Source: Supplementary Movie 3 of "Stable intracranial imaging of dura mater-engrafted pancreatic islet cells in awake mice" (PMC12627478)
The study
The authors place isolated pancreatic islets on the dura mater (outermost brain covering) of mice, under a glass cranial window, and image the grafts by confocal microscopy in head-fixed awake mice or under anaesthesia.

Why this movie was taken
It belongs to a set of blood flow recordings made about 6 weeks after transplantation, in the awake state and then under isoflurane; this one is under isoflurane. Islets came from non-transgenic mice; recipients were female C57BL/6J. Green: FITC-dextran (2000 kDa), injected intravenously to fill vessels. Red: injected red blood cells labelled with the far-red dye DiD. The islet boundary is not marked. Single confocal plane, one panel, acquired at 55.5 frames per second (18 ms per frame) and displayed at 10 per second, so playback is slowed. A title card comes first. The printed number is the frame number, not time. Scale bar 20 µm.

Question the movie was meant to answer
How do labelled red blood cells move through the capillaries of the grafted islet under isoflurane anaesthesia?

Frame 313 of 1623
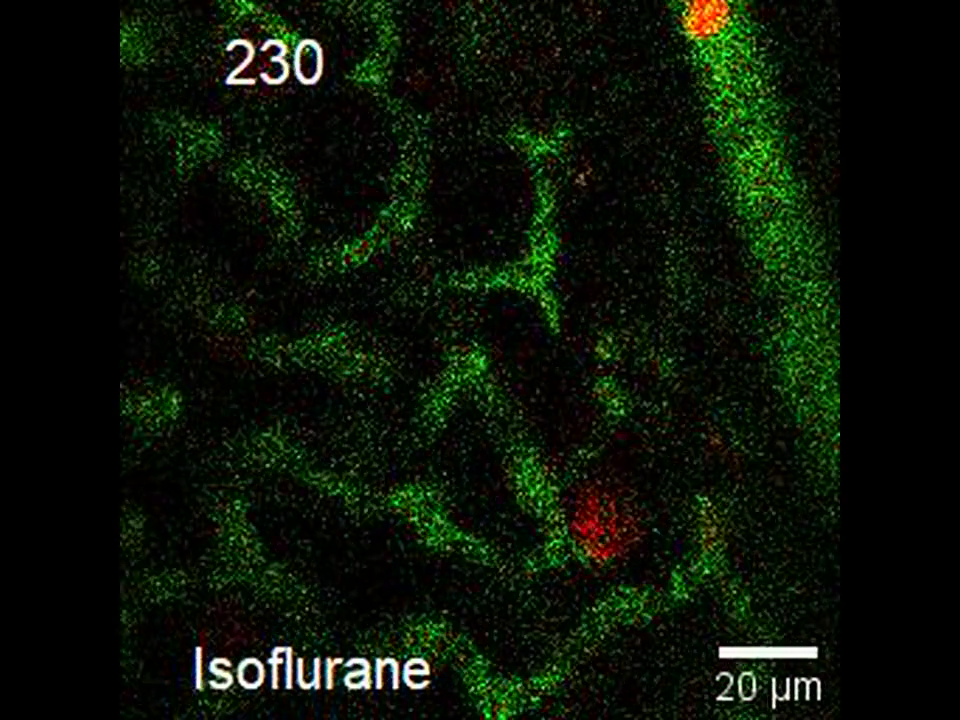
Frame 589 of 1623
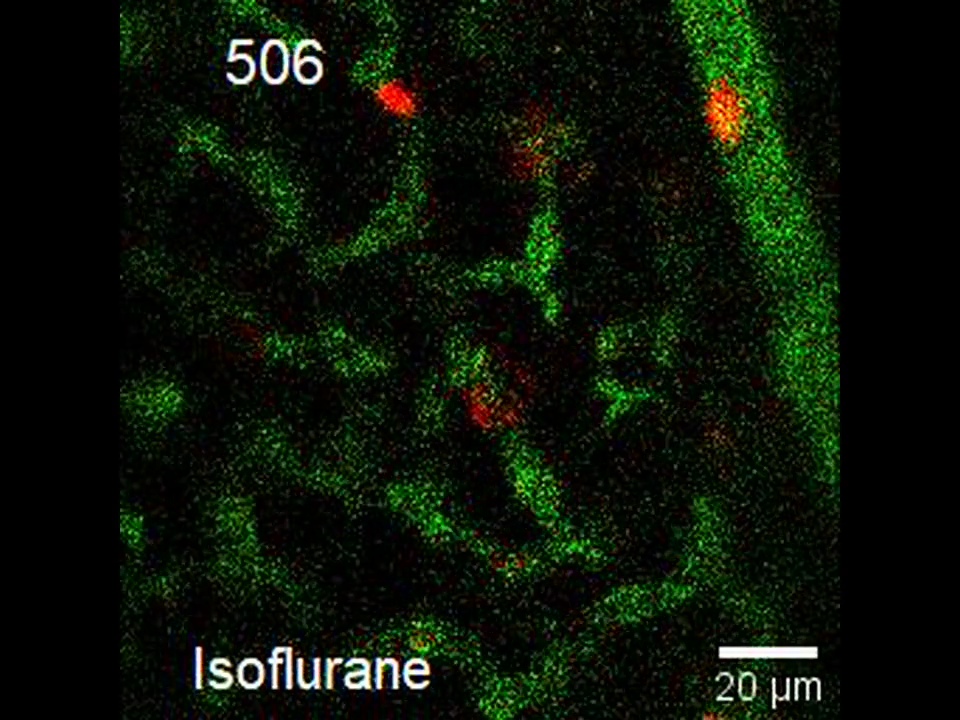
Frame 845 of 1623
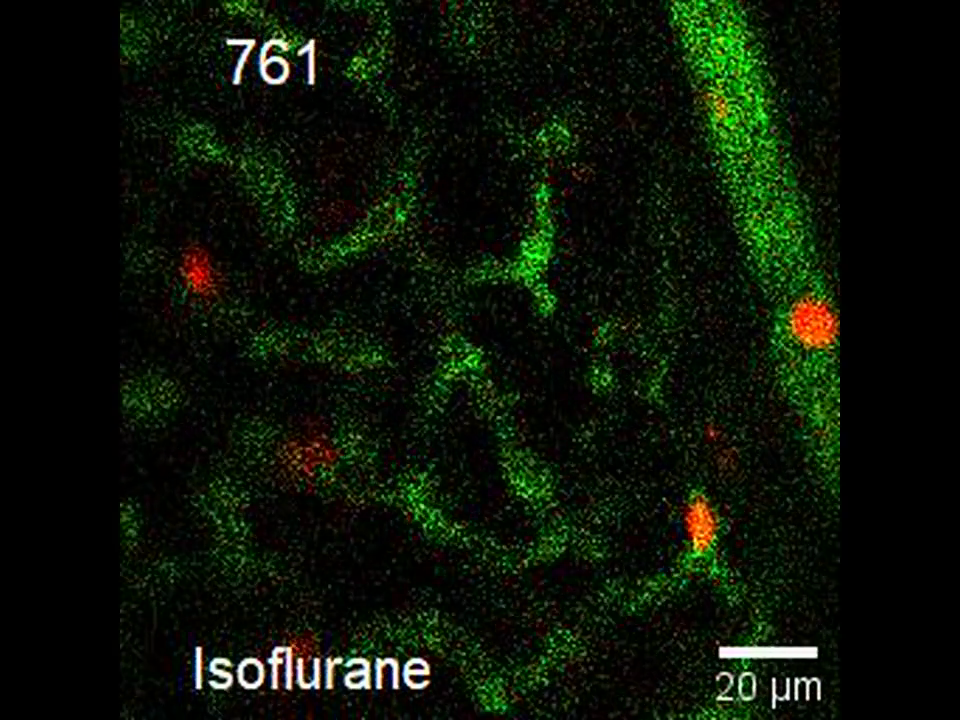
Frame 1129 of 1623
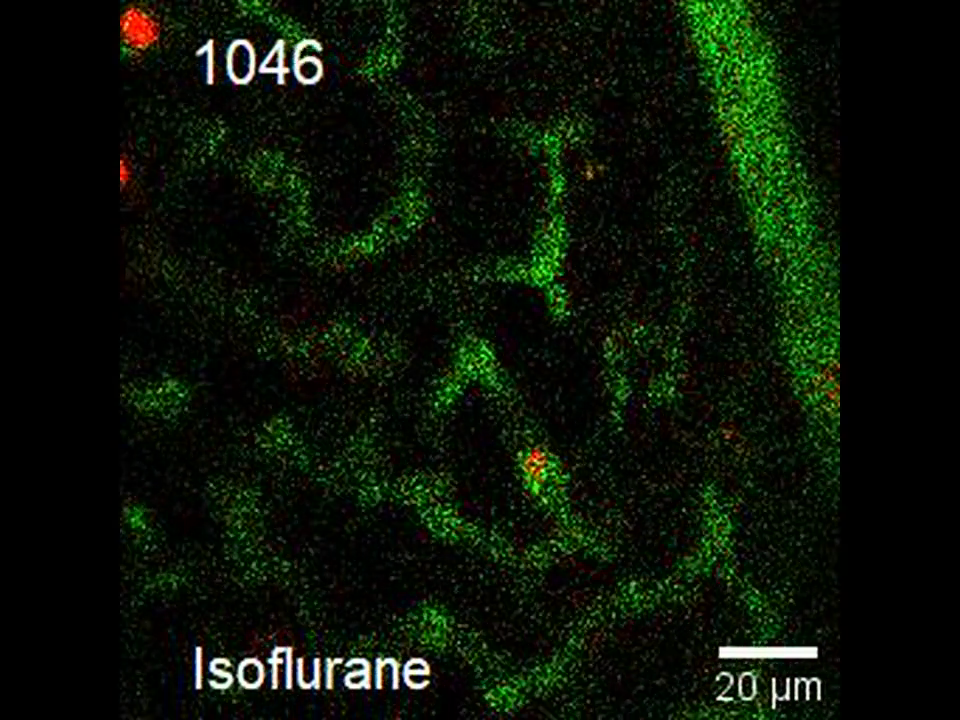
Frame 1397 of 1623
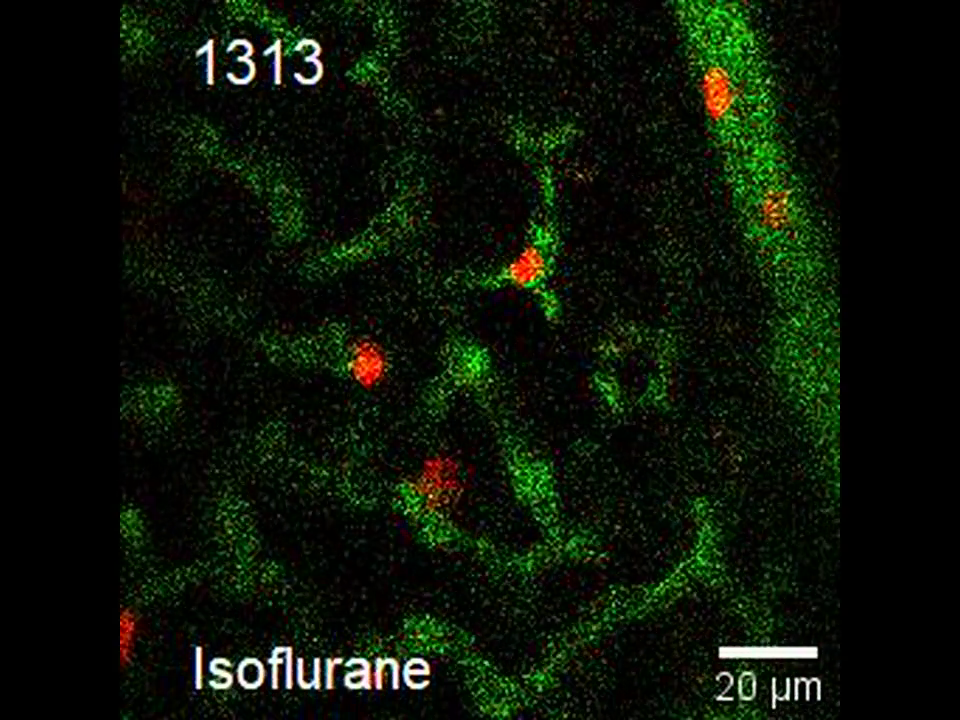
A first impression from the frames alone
The inferred flow directions cannot all belong to one simple circuit between graft and wide vessel. Inference from the notes: blood leaves the wide vessel for the small loop (soft signal near the wide vessel at 1482, cell in the feeding limb at 232 and 1528, cell in the stalk at 1019), continues toward the oblique capillary, and reaches the fork. The wide vessel itself was read as flowing from its fork end toward the other end. Blood falls down a pressure gradient, so a loop leaving the wide vessel farther downstream could not empty back into it upstream at the fork. Either the fork drains into another, hidden vessel, the loop has a different feeder, or the wide-vessel direction is wrong. The last is a real risk: a matched step of about 97 µm spans most of the visible vessel, so cells entering and leaving between views could be wrongly paired. Settling this would show whether the neighbouring vessel is an arteriole, a venule or only a bystander.

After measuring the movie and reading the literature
Graft and neighbouring vessel: no shared circuit shown
Tracking labelled red cells confirms that the large vessel beside the islet graft flows opposite to a small vessel entering the graft edge, but no junction with the large vessel is visible and the fork's direction is unsettled, so the apparent conflict is not a demonstrated paradox.

What would settle this, a depth stack, all raw frames or vessel staining, is unavailable, and the direction of flow in the fork stem remains open. Within those limits two directions are firm.

The first reader inferred flows that could not form one loop with the wide dural vessel, and suspected that the wide-vessel direction was wrong. It was not. Of 118 detections at its lower, fork end, 95 are followed one step (54 ms) later by one at the upper end, against a 37% baseline; only 48 are preceded by one. Matched cells keep lateral position and brightness. The vessel runs upward near 1.7 mm/s, a value truncated by the field. The feeding limb runs the other way: 4 of 4 cells followed from its top move down toward the graft, and the correlation agrees (z=35).

The rest of the proposed circuit is weaker. The bottom vessel carries cells rightward toward the fork, but the last step does not replicate: 54 ms pairs favour flow out of the stem, 108 ms pairs the reverse, neither surviving correction. Passage from the stalk into the oblique capillary rests on four events and was not shown.

The conflict also needs connections to the wide vessel, and none is visible. The limb's top and the stem both leave the focal plane. Backscatter in Movie 4, the same recording, places the wide vessel in tissue outside the graft. Defocused cells in the gap reveal a further channel moving downward at about 0.34 mm/s, although a neighbouring control path is partly positive, so its position is approximate. Before the 4 limb entries, a slow dim signal lies on or beside the wide vessel's left side; that is only suggestive. One result runs against fork drainage: gap signal slightly precedes stem events.

I infer that the one-loop premise fails, through an unseen branch, an out-of-plane vessel or inward flow at the fork. Which of these holds is untested, as is whether the wide vessel is an arteriole, a venule or a bystander.

In the awake Movie 1, another field, two thin vessels beside the graft also flow in opposite directions, so opposed neighbours are not remarkable. The paper gives speeds and diameters but no directions in the passages and figures read. In native pancreas, red-cell tracking already showed that islets are not closed loops. This is a sound caution with an ordinary explanation.

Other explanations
Rivals 2 and 3 overlap with the best explanation, since each also removes the conflict, so the figures do not sum to one.
1. Wide-vessel direction misread by aliasing or mis-pairing: lateral r=0.75, 48 of 118 reverse matches at baseline. About 2%.
2. The limb branches directly off the wide vessel near its downstream end and the fork drains elsewhere: for, the limb fades beside the wall; against, the slow defocused precursor, 4 events. About 30%.
3. Blood enters the graft at the fork stem instead of leaving: for, reverse-order excess at 108 ms and the gap signal before stem events; against, outward excess at 54 ms and strong rightward flow in the bottom vessel, which could however leave by another branch. About 30%.
4. Gap signal is glow from the wide vessel or feeder: opposite sign argues against the wide vessel, survival after removing feeder events argues against the feeder; the adjacent control path is partly positive. About 15%.
5. A true single loop returning upstream: excluded under steady flow (established knowledge). About 1%.

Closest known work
Nearest: PMC10378168 (opened, passages), which cites RBC tracking in 391 native mouse islets showing bidirectional flow between islet and exocrine tissue and reports no individually dedicated arterioles. Same: an islet is not a closed feeder-drain loop. Differs: native pancreas. Left as new: only direction signs in one dura-graft field.
PMC8142941 (opened, passages): review stressing heterogeneous flow directions; native pancreas.
PMC6048163 (opened, passages): direction and speed from scan-distorted RBC images in ear skin; no islets.
PMC8104082 (opened, passages): eye-grafted islets; no such circuit in the passages read.
PMC5119596 (islet blood flow, cited there): could not be opened.

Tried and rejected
Recovering missing frames from Movie 4: identical frames. Axial correlation in the oblique and fork capillaries: no clear or no consistent peak, as cells cross most of a segment in 54 ms. Gap vessel as drain or feeder of the fork: 6 lower-gap frames against 30 stem frames are too few; one pairing each at lags -1, 1, 4 and 5. Gap vessel as source of the limb: 2 of 4 entries (t33, t292) had a lower-gap cell 5-6 steps before, but the gap flow runs downward, away from the limb's top. Row-scan cell shape was not measured, for want of a reference shape. Awake wide vessel: no direction signal.

